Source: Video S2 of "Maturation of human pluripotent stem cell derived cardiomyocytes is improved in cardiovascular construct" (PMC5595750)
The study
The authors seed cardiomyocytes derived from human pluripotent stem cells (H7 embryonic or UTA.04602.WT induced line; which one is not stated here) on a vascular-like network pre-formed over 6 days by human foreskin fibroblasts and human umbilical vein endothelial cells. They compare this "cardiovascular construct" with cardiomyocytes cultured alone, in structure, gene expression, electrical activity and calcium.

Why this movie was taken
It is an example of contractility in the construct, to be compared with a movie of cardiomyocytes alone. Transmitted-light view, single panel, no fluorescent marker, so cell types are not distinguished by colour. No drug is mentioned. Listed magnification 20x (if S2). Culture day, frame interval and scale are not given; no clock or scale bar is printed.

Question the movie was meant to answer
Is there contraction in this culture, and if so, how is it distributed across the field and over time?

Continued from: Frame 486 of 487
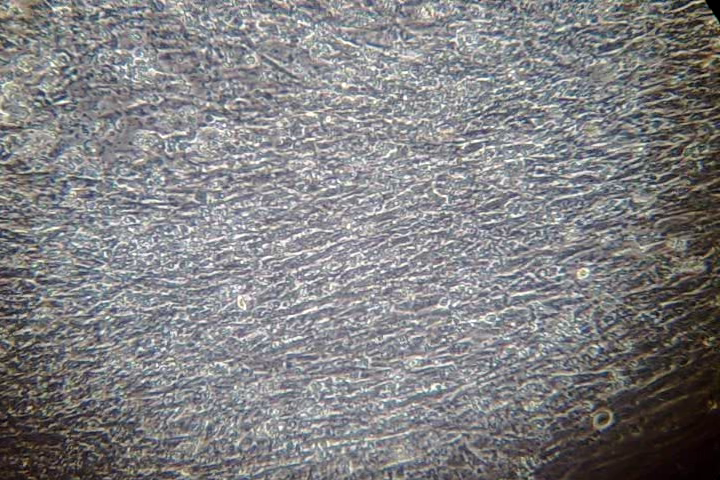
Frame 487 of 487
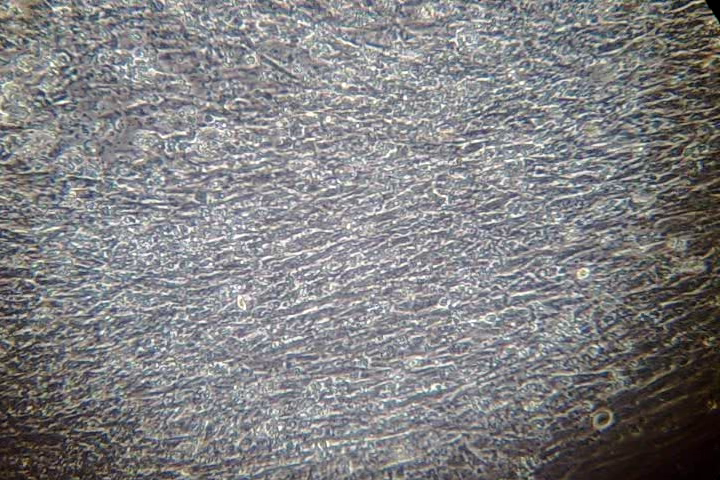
The movie ends with the layer still contracted. The rows keep the position they were pulled to and do not yet recoil, while the ring-shaped body near the dim edge remains where the sheet hardly moves. A further very slight shift is common to the whole picture.

The contraction is therefore cut off on its plateau, so relaxation of this last beat cannot be judged, although the preceding full beats all returned to rest. On the movie's question, this layer does contract: repeatedly, almost simultaneously across most of the field, and with the same uneven map, strongest in the rows beside and beyond the disordered patch and weakest at the dim edge. Which of the moving cells are cardiomyocytes and which are stroma carried along remains unknown without markers.

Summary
The construct holds human cardiomyocytes on a fibroblast and endothelial bed. In stem-cell-derived cardiomyocytes generally, spontaneous depolarisation raises calcium, calcium-bound troponin lets myosin pull on actin, gap junctions spread the impulse, and matrix passes the force to non-muscle neighbours.

The movie shows a confluent layer of nearly parallel cells beside a disordered patch, and the layer beats. It opens contracted and relaxes by about frame 18. Contractions then start near frames 51, 146, 257, 363 and 471, with peaks near 63, 158, 269 and 376; the last is still held at frame 487. Each rises in about 7 frames, holds for about 10 and relaxes over 16-18, then the layer is still. Travel is small, a fraction of the gap between rows, but it repeats with the same map and strength. Sharpness changes near 117, 220, 342 and 405 carry no local movement and are not beats; the ten-frame redraws are video encoding, and slow shifts shared by the whole picture are camera movement. At assumed ordinary video rates the record lasts 16-19 seconds.

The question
Yes, there is contraction, and it is distributed across most of the field. About two-thirds of the layer moves measurably at each peak, while pairs of resting frames show no such movement. Rows beside and beyond the disordered patch are drawn toward it; the band at its border is compressed by a few per cent and rows farther out are stretched. The ring-shaped and far-side rounded bodies lie where the sheet hardly moves. Regions start within about two frames of each other without a consistent order, so the field acts as one coupled sheet and no wave or origin is resolved. The later onsets are 106-111 frames apart, about 14-17 beats a minute at ordinary video rates. In the study's movie of cardiomyocytes alone, movement is weaker and concentrated in one part of the field. The movie does not show which cells generate the force.

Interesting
1. The early rhythm is quicker. The half-way points of the first two relaxations are only about 64 frames apart, then onsets are 95 frames apart, and later ones 106-111. Twitch shape stays the same, so uneven frame timing is less likely. Pacemaking may slow after handling or cooling, but this is a guess. Longer recordings at controlled temperature with voltage mapping would test it.

2. Rows move more across their grain than along it. Long cells seen here may be stroma dragged by cardiomyocytes above, below or near the patch, rather than cells shortening themselves. Confidence is moderate for the movement and low for the cause. Troponin and collagen staining of the same field after filming would separate them.

3. The whole field pulls within a couple of frames. In sheets of human stem-cell-derived cardiomyocytes, excitation spreads from one region while contraction starts at several sites, giving synchronous movement (PMC7511828). The same may happen here, too fast for this frame rate. High-speed calcium or voltage imaging, with and without gap-junction block, would distinguish electrical coupling from mechanical tugging.

